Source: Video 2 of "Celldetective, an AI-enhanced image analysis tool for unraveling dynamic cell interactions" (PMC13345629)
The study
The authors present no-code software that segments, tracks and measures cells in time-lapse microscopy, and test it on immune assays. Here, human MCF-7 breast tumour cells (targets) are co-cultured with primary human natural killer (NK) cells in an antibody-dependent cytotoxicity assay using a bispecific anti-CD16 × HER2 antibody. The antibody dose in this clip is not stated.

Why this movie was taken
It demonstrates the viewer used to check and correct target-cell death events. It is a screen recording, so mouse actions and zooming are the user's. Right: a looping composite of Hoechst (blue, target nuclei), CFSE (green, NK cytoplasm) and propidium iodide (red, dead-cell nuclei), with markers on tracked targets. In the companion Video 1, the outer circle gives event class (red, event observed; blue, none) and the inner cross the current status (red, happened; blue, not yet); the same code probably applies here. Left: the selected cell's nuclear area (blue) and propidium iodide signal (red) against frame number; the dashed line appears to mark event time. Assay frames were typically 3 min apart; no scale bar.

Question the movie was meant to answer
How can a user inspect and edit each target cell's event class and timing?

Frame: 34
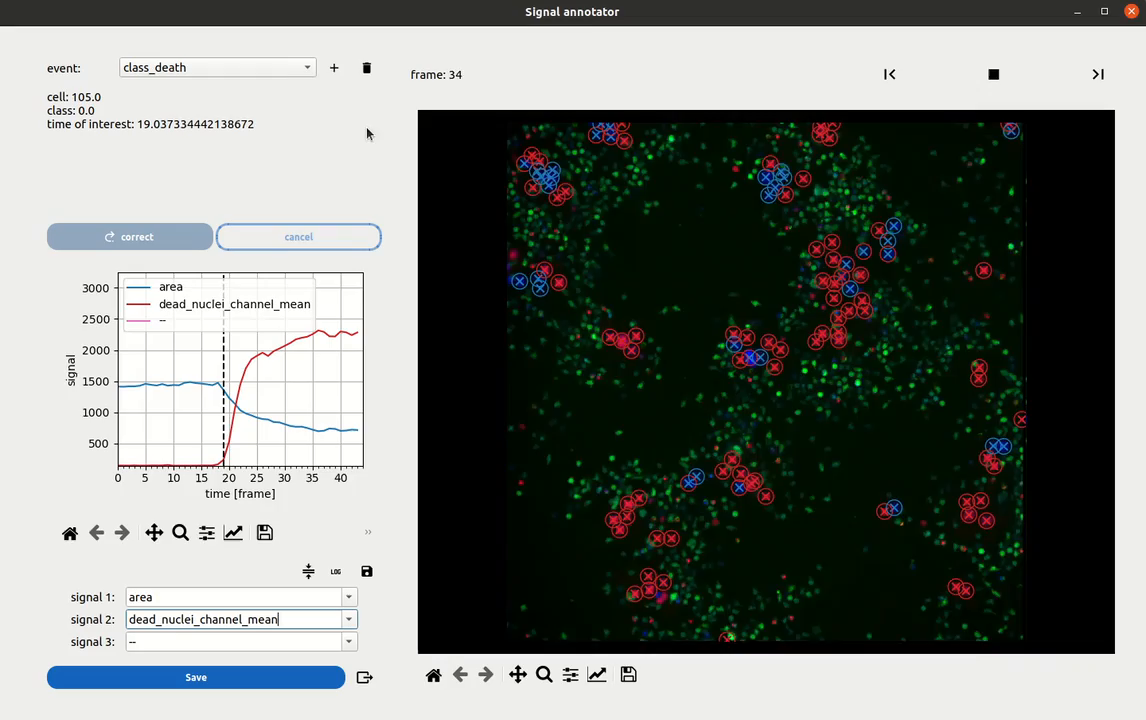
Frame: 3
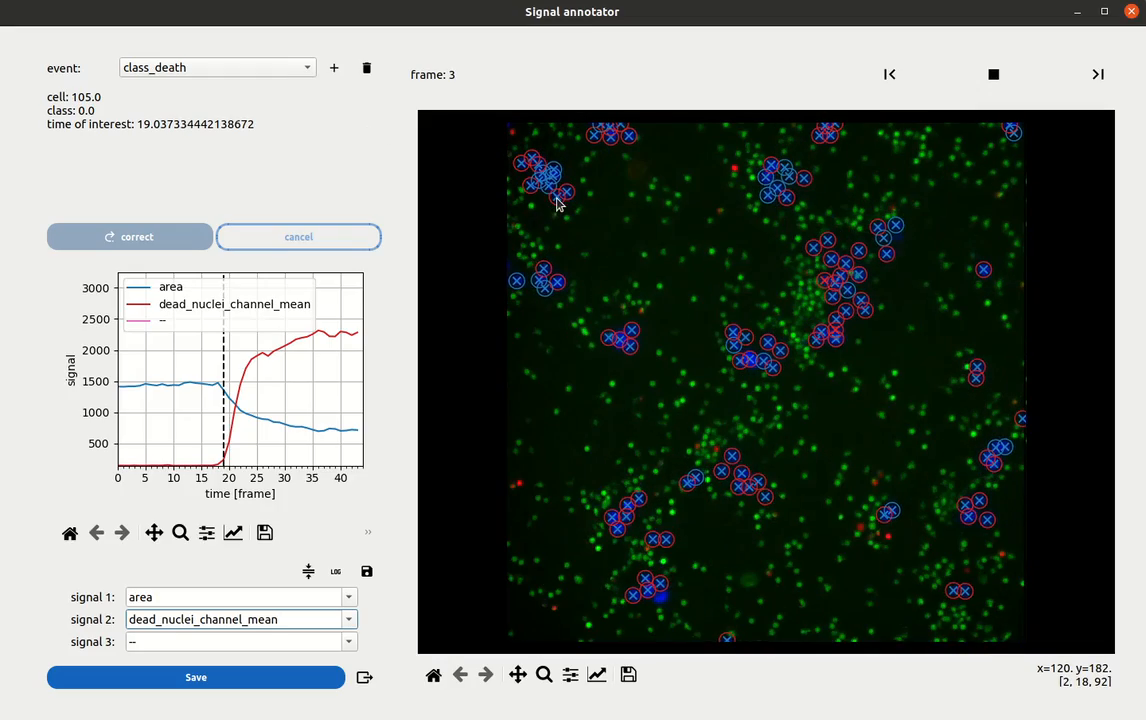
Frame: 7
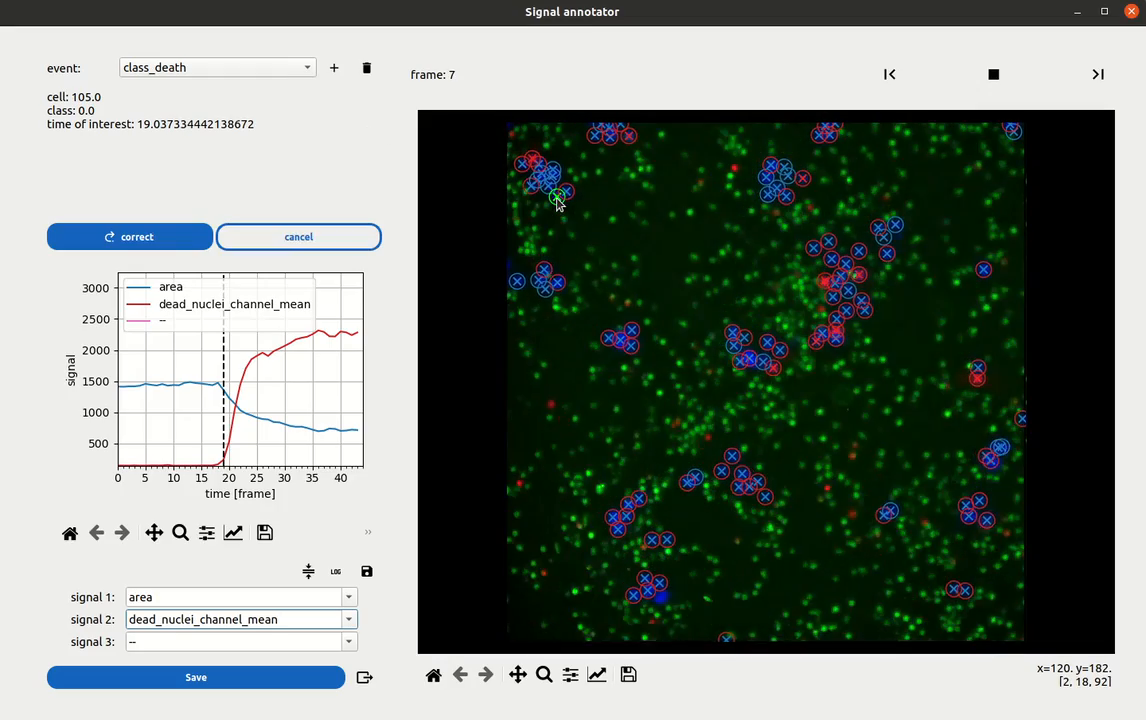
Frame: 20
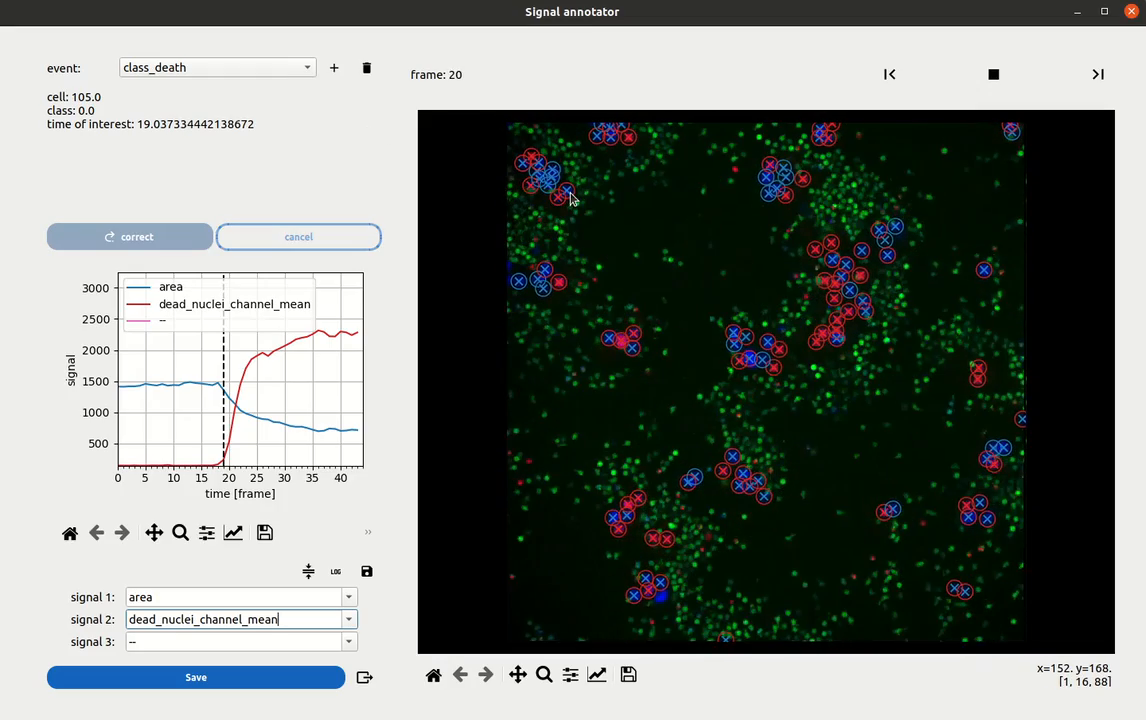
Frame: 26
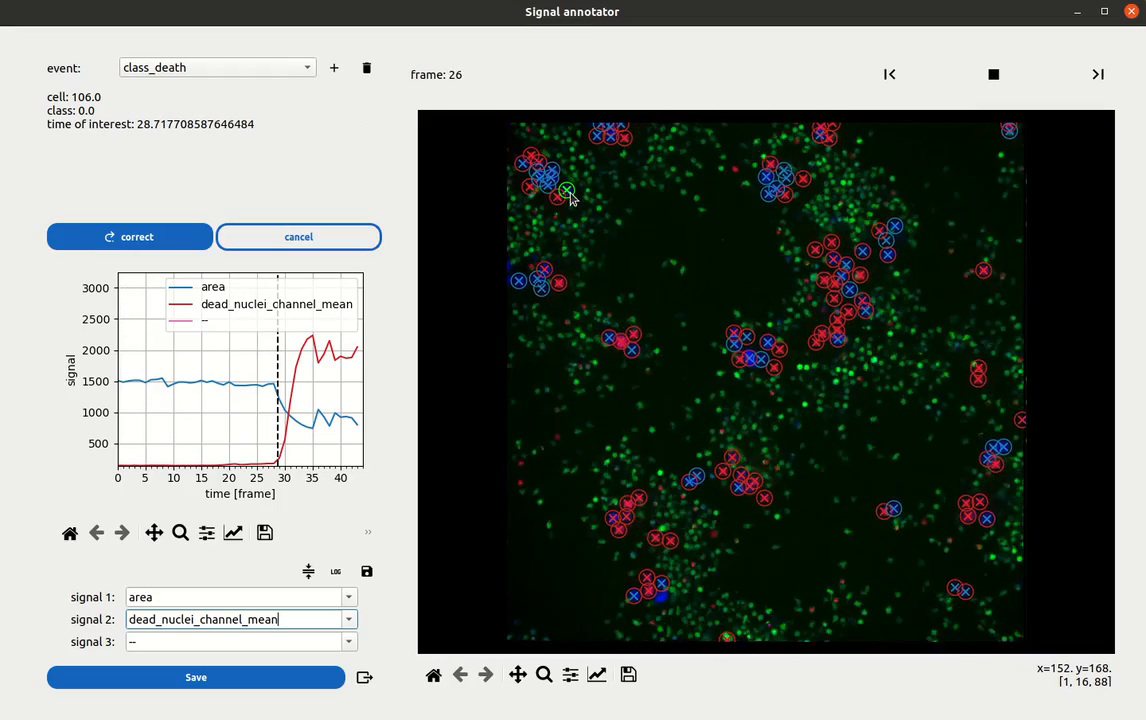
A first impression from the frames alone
NK cells disperse and then re-form crowds close to, but offset from, their starting crowds. Seen: at clock frames 0-3 NK cells form dense groups near several clusters. They are most even near frames 9-10, and by frame 20 are condensed again in broadly similar neighbourhoods. The groups sit shifted to one side, and the largest cluster loses NK cells on one flank while gaining them on the other. Simple one-way recruitment does not predict this sequence. Inference: bulk flow after loading may move loose cells before adhesion takes over, or NK cells may leave killed targets and gather at living ones. A shift in the same direction at several sites would favour flow.

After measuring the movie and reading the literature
Killer cells drift together before crowding near tumours
In one field of one tumour-killing assay, immune cells away from the tumour cells shift together in a turning drift for about the first half hour while their early groups fade, and new crowds then form for reasons this clip cannot settle.

What cannot be tested comes first. There is no NK-only, fixed-NK, no-antibody or bead control, this is one field of one movie, and no second movie shows the same loading phase. Causes below are inferred.

NK cells begin in loose groups, become evenly spread, then pack into denser crowds. Their variance-to-mean ratio falls from 2.3-2.7 at clock 0-2 to 1.3-1.4 at clock 8-10, then reaches 4.1 by clock 17. Enrichment beside targets dips in parallel, 1.45 to 1.08 to 1.39. Blur at clock 7-8 and a rise in detected cells from about 600 to about 900 contribute, but sharp frames 9, 10 and 12 remain even.

The claim that crowds return to similar, offset places is not supported. Later density maps barely correlate with the first (about 0.1), and the best common shift (r 0.33) is below the null limit (0.41). The flank switch is seen at one cluster.

NK cells away from targets share a non-zero, turning displacement in 10 of 10 steps from clock 0 to 10; later pairs peak within about 2 px of zero. The stop lies somewhere between clock 10 and 14, so I cannot say that crowding begins only after it. Targets stay fixed. Propidium iodide-positive spots match the NK vector 47 of 248 times against 13.4 expected, which favours passive transport. Against this, 201 spots do not match, debris peaks at zero in 9 of 10 steps, and the NK direction is the best of 36 in only 4 of 10. I put passive drift of these cells at 0.8.

Whether drift dissolved the crowds is less certain (0.55). A uniform shift would move a crowd intact; the map at clock 4 still correlates 0.65 with the start, and no shared vector was found beside the largest cluster. Unequal sticking or new arrivals would also be needed.

Re-formation is unresolved. Its minimum transport, about 1.0-1.2 um/min on an inferred scale, fits ordinary NK motility. Yet dead bodies also shift into the crowds, from 0.88 to 1.70 times mean density, which fits sweeping, dragging or deaths inside crowds. No movement up the crowd gradient was found, but that test is weak.

The paper reports that effectors form dense clusters, but I found no early drift or dispersal in the parts and figures read. Flow-driven redistribution of unattached cells is known. The useful message is modest: early NK positions in this clip should not be read as migration.

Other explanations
A. NK cells leave killed targets and gather at living ones. For: flank switch at 1 site. Against: the early motion is shared across the field and turns step by step; by eye, most target markers are still unconverted then. NK departures were not linked to individual deaths, so this is not formally tested. 0.07 for the dispersal.
B. Stage or registration drift. Against: targets and static red bodies stay put while NK cells move. 0.02.
C. Focus, detection or new arrivals flatten the pattern. For: blur at clock 7-8 and a count rise from about 600 to about 900. Against: still even in sharp frames 9, 10 and 12. Sole cause 0.1; contributor likely.
D. Directed or NK-to-NK recruitment forms the new crowds. For: NK in the future void area fall from 219 (clock 12) to 74 (17) and 33 (22). Against: linked steps show no up-gradient drift, but simulated drift was poorly recovered once random steps reached 7 px. 0.15.
E. Residual sweeping or dragging forms the crowds. For: debris relative crowd density rises from 0.88+-0.13 (36 spots, clock 10) to 1.34+-0.13 (34, clock 17) and 1.70+-0.13 (37, clock 22); spots in the future void fall from 17 to 6 to 2. Low-CFSE spots rise from 0.96 (12 spots) to 1.37 (11 spots), too few to rely on. Against: no common vector after clock 12; the same spots were not tracked, so new deaths inside crowds could give this. 0.35.

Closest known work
Nearest opened: PMC6237340 (passages), uneven distribution of seeded cells caused by suspension flow, convection and vessel movement before attachment. Same: passive redistribution of loose cells after loading. Differs: adherent-cell seeding, no killing assay, no live tracking. What is left as new: only that a shared, turning NK drift is visible in this published clip; no new principle.
Opened: PMC7669268 (passages), cytotoxic T cells swarm to tumour masses by CCL3/CCL4 signalling. Same: effectors gather. Differs: T cells in 3D matrix, directional tracks and perturbations; no link to the present crowds is shown.
Not opened, search openings only: PMC3945532 (human NK migration and contact in microwells); PMC8298713 (test separating chemotactic approach from blind migration).

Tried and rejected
Global and tile cross-correlation was locked to static marker residue in many pairs. Displacement histograms including points near targets were often dominated by zero; debris peaked at zero in every pair. After excluding those points, NK showed the shared vector but debris still peaked at zero in 9 of 10 early steps. Zoomed-view histograms found no coherent vector, including in steps where the full field drifts. Local-tile vectors reached threshold in only 10% (clock 3-4) and 14% (9-10) of tiles against 6% and 2% in the null, so this test barely detects the known drift and its later negatives carry no weight. Up-gradient test: 0 of 16 later pairs clearly positive, but underpowered. Single-offset test: not significant. An early label crop missed the frame counter. Not possible with remaining calls: tracking individual NK cells from crowd to crowd, separating loose from stuck debris, and linking NK departures to target deaths.

